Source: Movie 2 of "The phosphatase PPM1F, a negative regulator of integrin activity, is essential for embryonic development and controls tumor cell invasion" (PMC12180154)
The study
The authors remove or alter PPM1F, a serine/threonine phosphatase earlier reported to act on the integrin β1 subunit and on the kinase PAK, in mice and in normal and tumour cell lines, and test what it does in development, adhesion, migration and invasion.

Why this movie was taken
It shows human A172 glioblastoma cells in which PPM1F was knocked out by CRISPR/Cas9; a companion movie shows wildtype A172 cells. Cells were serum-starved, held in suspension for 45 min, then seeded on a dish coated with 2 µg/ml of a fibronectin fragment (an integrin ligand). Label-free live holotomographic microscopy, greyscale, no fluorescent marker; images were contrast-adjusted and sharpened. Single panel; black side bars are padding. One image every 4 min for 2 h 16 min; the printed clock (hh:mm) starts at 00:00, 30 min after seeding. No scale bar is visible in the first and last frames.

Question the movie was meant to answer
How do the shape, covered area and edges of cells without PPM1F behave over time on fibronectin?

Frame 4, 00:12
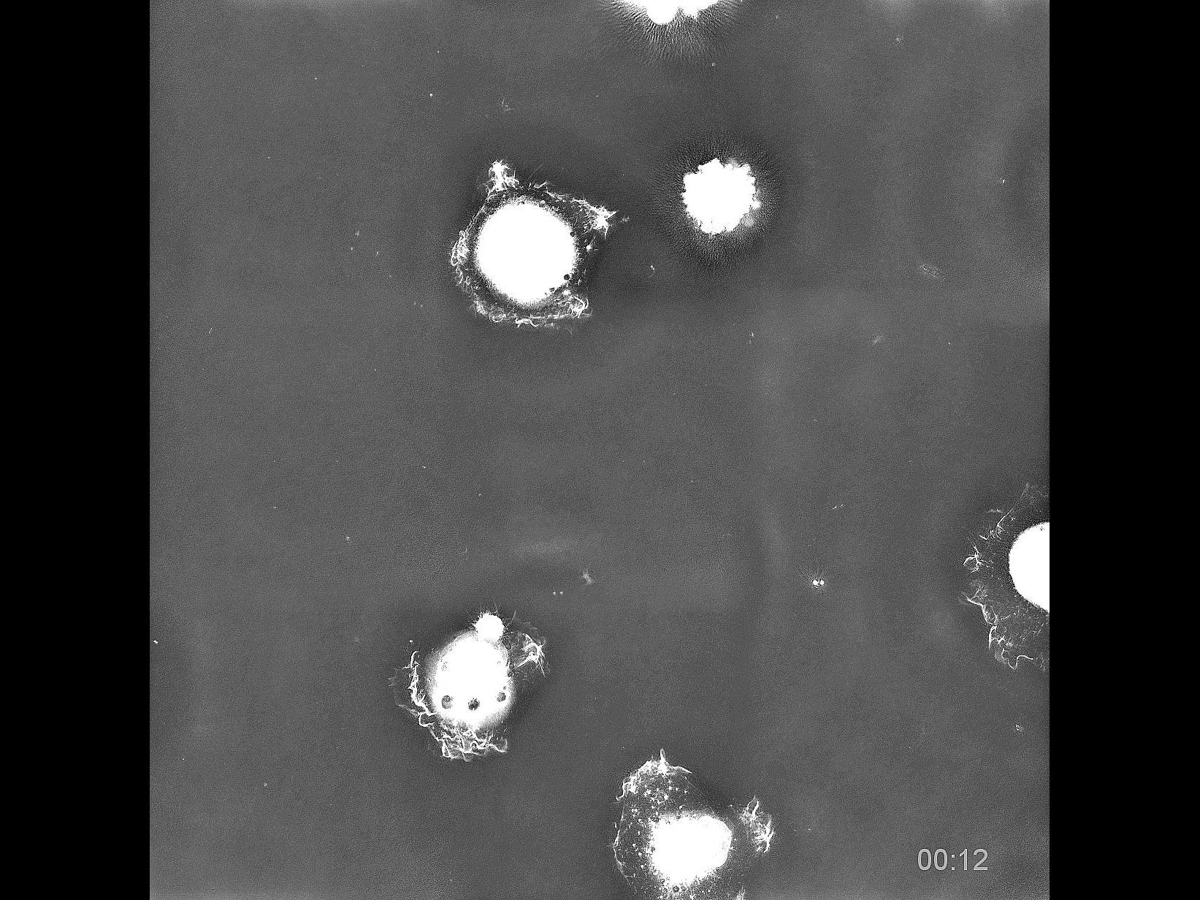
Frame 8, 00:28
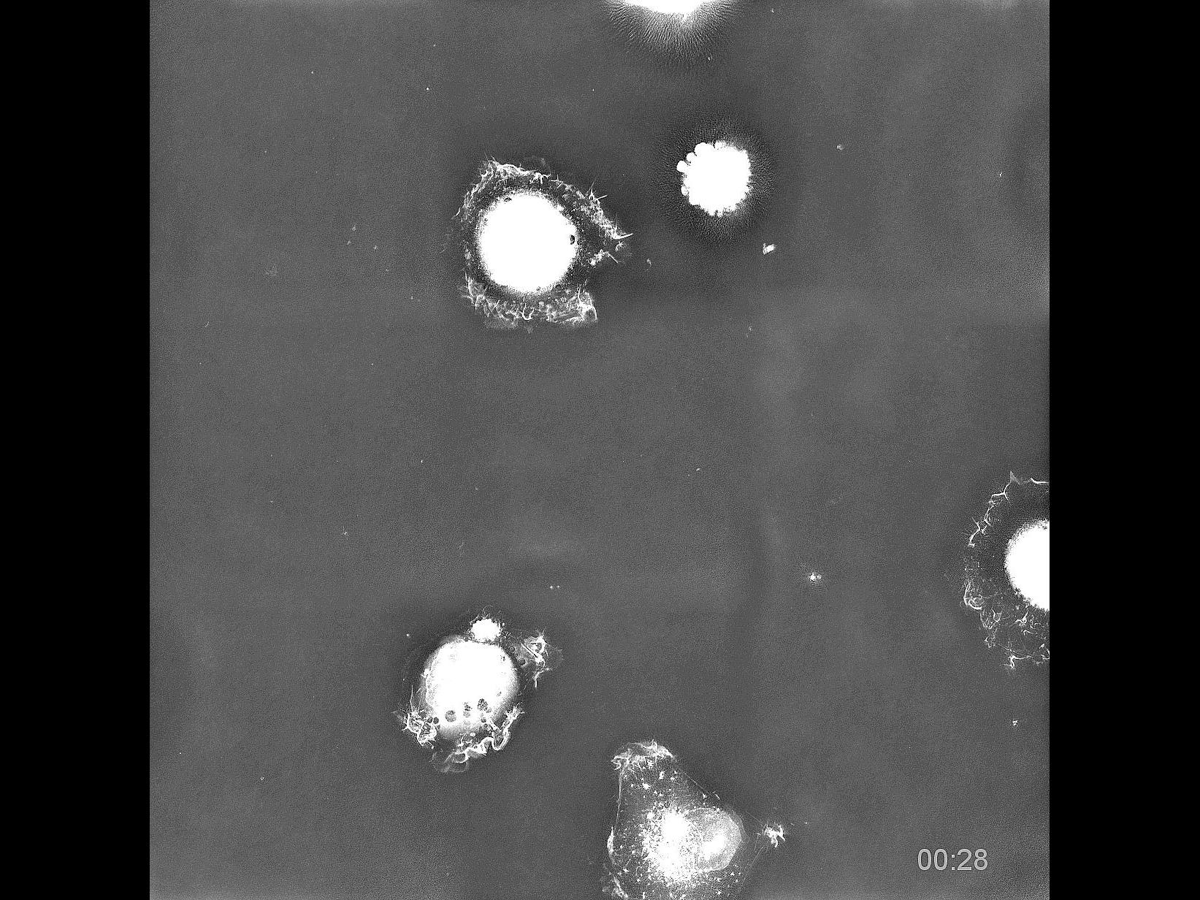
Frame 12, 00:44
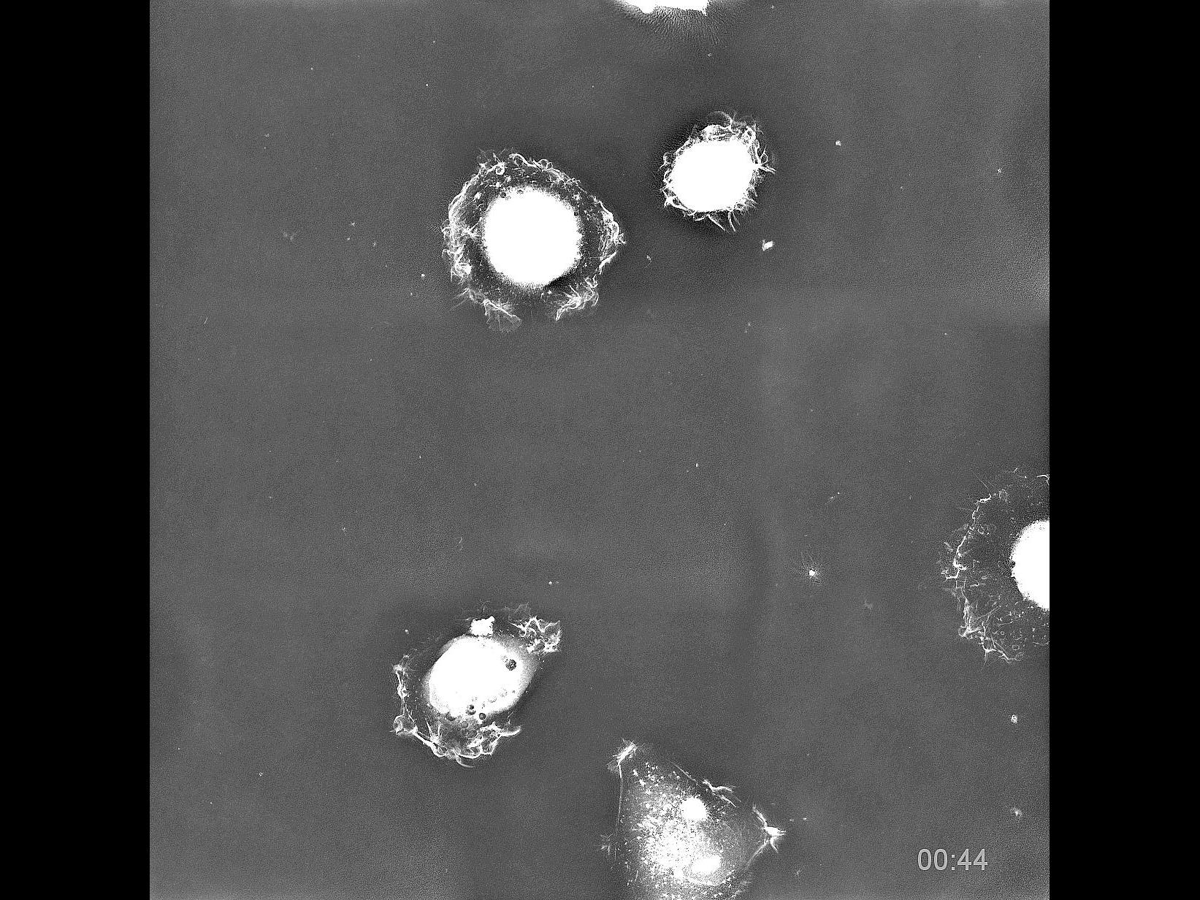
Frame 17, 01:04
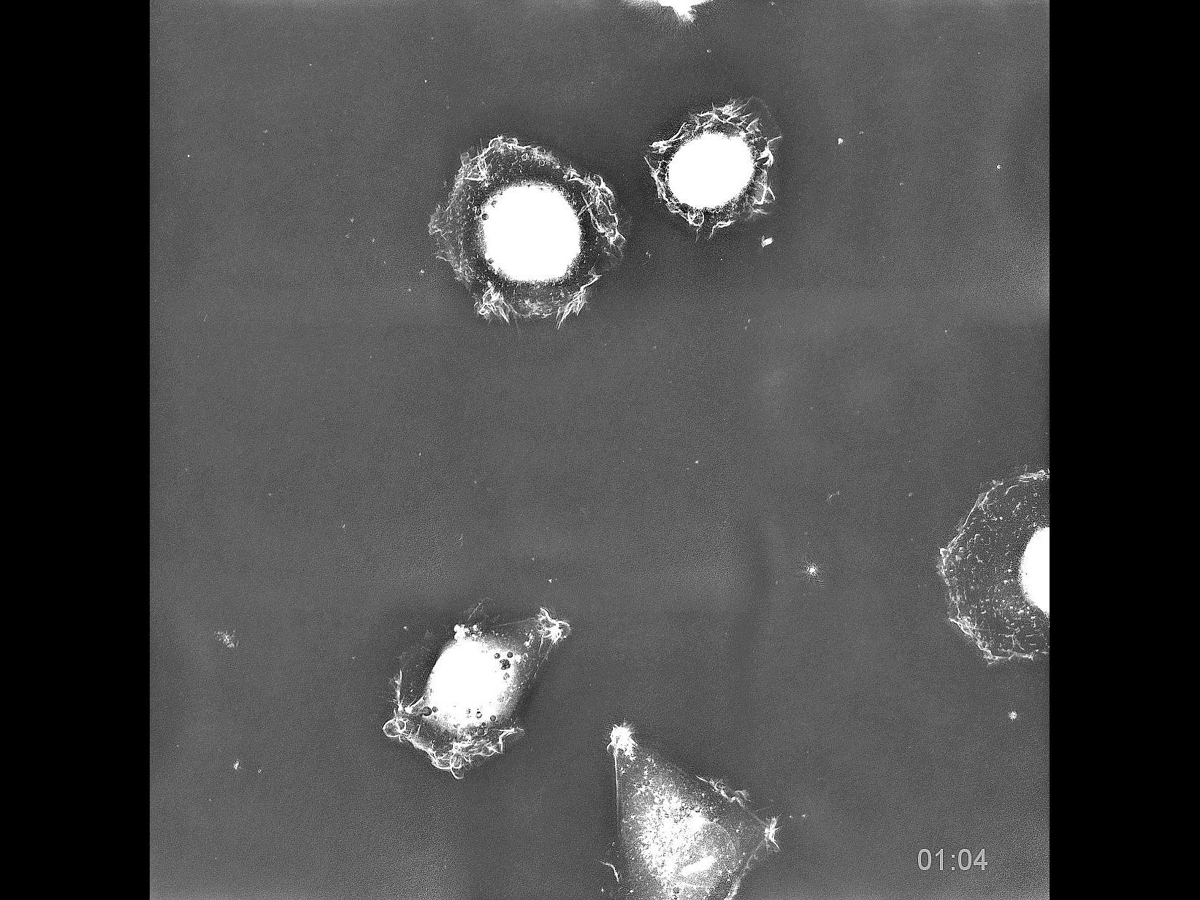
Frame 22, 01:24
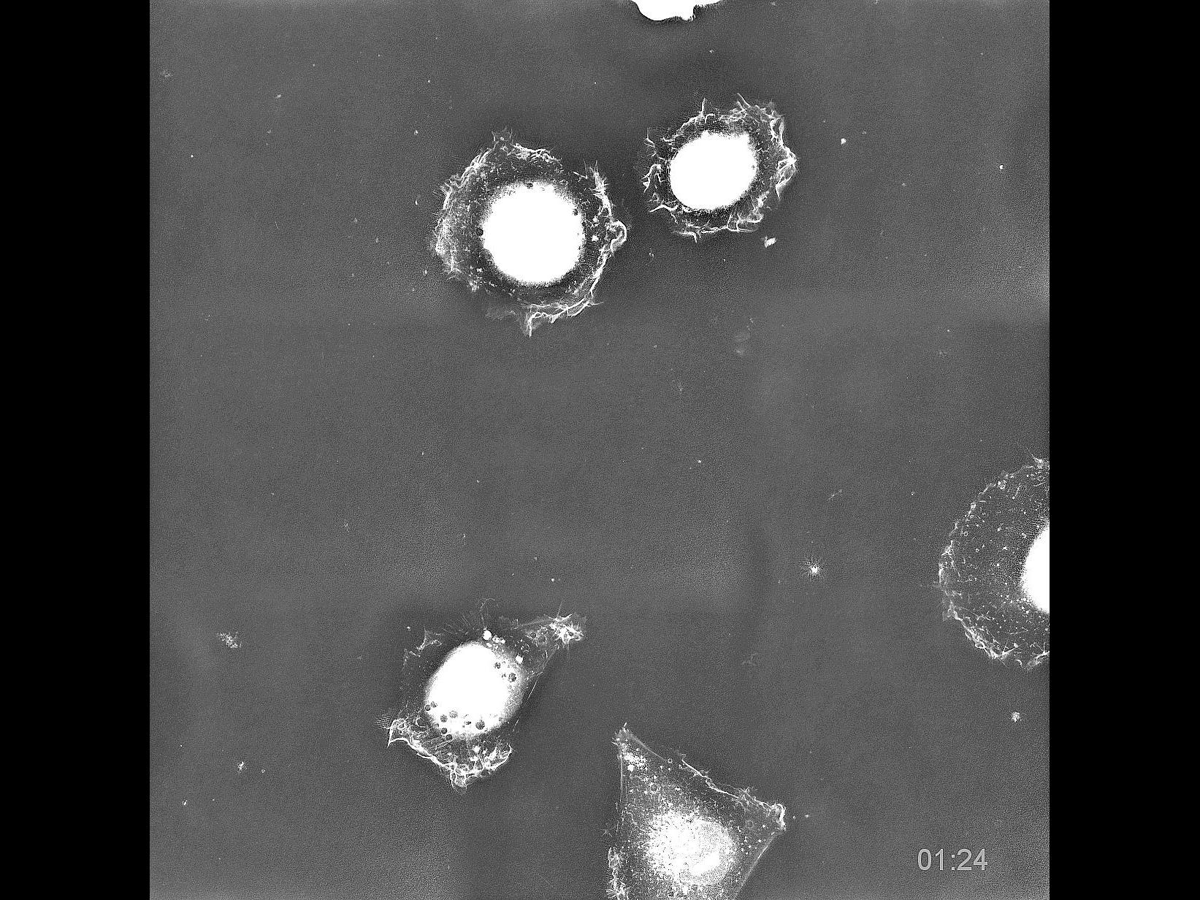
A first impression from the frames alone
Body thinning goes with loss of radial symmetry rather than with footprint or time since spreading began. The central cell has the widest near-radial skirt early on, yet its body stays thick until at least 02:12. The cell at the lower frame edge, which already has distinct corners, thins by about 00:20. The late spreader starts spreading more than 30 min after the central cell, yet its body slopes into its wider lamella by about 02:00, before the central one shows any change. Asymmetric traction may be needed to pull the body down, while balanced radial ruffling leaves it piled up (inference). If so, the knockout phenotype might be delayed symmetry breaking rather than weak protrusion. The vacuolated cell, elongated but still thick, is a partial counterexample.

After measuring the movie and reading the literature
Losing round shape does not explain cell flattening
Among five spreading knockout cells the angular ones seemed to flatten first, but two of the five contradict this and a control cell flattened with its body centred in a near-round outline, so losing a round shape is not required.

Missing first: height and traction cannot be measured here, because the bodies are saturated on the display. What follows concerns loss of saturation in five knockout and two wildtype cells.

Suspended cells landing on fibronectin push out a thin skirt while their rounded body sinks. The first reader saw that knockout bodies seemed to sink in cells that had lost their round outline, and suggested that lopsided pulling lowers the body.

Three of five knockout cells fit. The angular lower-edge cell goes from saturated fraction 0.34 to 0.06 between 00:16 and 00:28. The rounder central cell stays white until the last frame, when one side slopes. The late cell slopes clearly at about 02:04, only about 12 min earlier, and its white area grew meanwhile. Two of five do not fit: the elongated vacuolated cell stays thick through most of the movie, and the right-edge cell, which has the widest skirt, turns angular but keeps a white body.

The wildtype movie is the main test. One isolated cell loses its saturation steadily, 0.45 to 0.01 over 44 min, while its area grows by 45% and its body stays centred within 6% of its equivalent radius. It touches a neighbour part-way, but 0.45 to 0.35 came before contact. The second isolated wildtype cell is round and already thin at frame 1, but its body is off-centre by 12-19%, so it is not clean evidence. Thus one clean wildtype cell shows that symmetry loss is not required; I claim no frequency.

Spreading relative to cell size explains the wildtype cell and the thick central knockout cell, which has a larger body at similar footprint. It does not explain everything: the lower-edge cell thins at a low ratio (cropped), the central cell waits about 35-40 min at a high one, and the right-edge cell has a wide skirt and a thick body. Across six cells thinness correlates better with body offset (rho 0.66) than with area/body (0.26), with far too few cells to decide. Attachment history and cell heterogeneity remain open.

The paper attributes the delay to excess integrin adhesion. Its Fig. 8 shows a round, well-spread wildtype cell and star-shaped, poorly spread knockout cells, against 'delayed symmetry breaking'. Figs 4, 5, 7 and Additional files 4, 5 do not address thinning. The nearest opened paper ties nuclear height to spread area; another also gives stress fibres a role. Nothing new is established; a knockout-only effect of uneven protrusion is not excluded.

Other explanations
1. Symmetry loss required in general: about 0.03. FOR: over six cells thinness correlates with body offset (rho 0.66) and circularity (-0.60), n=6, genotypes mixed; wildtype left cell is thin and off-centre by 0.12-0.19; the upper wildtype cell lost its last saturation after touching a neighbour. AGAINST: that cell's steady thinning with centred body; 2 of 5 knockout cells.
2. Asymmetry helps only in stalled knockout cells: about 0.12. FOR: 3 of 5 cells. AGAINST: 2 of 5; for the late cell, body offset rises 0.05 to 0.21 over f26-31 by one segmentation but stays 0.07-0.10 by outline, whose outline partly includes a neighbour, so even its asymmetry onset is method-dependent.
3. Unknown attachment time or clone heterogeneity: about 0.25. FOR: filming began 30 min after seeding and the lower-edge cell was ahead at f1; handles the right-edge cell. AGAINST: not testable here.
4. Display saturation produces the apparent order: about 0.1. It hides slow thinning in large, thick bodies; it does not hide the lower-edge cell's real change.

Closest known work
Nearest opened: PMC8730821 (perspective, passages): nuclear height follows cell spread area across cytoskeletal disruptions, with actomyosin dispensable; same direction as my reading, but nuclei rather than whole bodies. PMC4177564 (opened, passages): cell and nuclear projected areas correlate robustly in mesenchymal stem cells, but it argues stress fibres compress the nucleus, so it leaves room for a traction role. PMC6310885 (opened, passages): isotropic (40%) and anisotropic (60%) spreading coexist, the latter with concave edges; covers shape and area, not height. PMC12180154 (source, opened): same cells and delay, area only. PMC4749545: abstract seen only. Left as new: nothing established; only the untested knockout-restricted idea.

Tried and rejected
Footprint/body ratio as a clean predictor: does not rank knockout cells (central 2.73, late 2.60, lower-edge 2.69 cropped, vacuolated 2.22). Within-cell correlations: signs differ (thinness against circularity -0.60 late, +0.40 vacuolated; against area +0.35 central, -0.26 vacuolated). Time: rho 0.46 central, 0.45 late, 0.64 lower-edge, 1.00 upper wildtype, -0.24 vacuolated. Outline tracing failed locally at neighbours (late f30-35, upper wildtype f7) and at a faint edge (left wildtype f7-8), so those shape values are unreliable. Wildtype cells in clusters were not counted. Needed but not possible here: unsaturated height, traction, micropatterned adhesion.

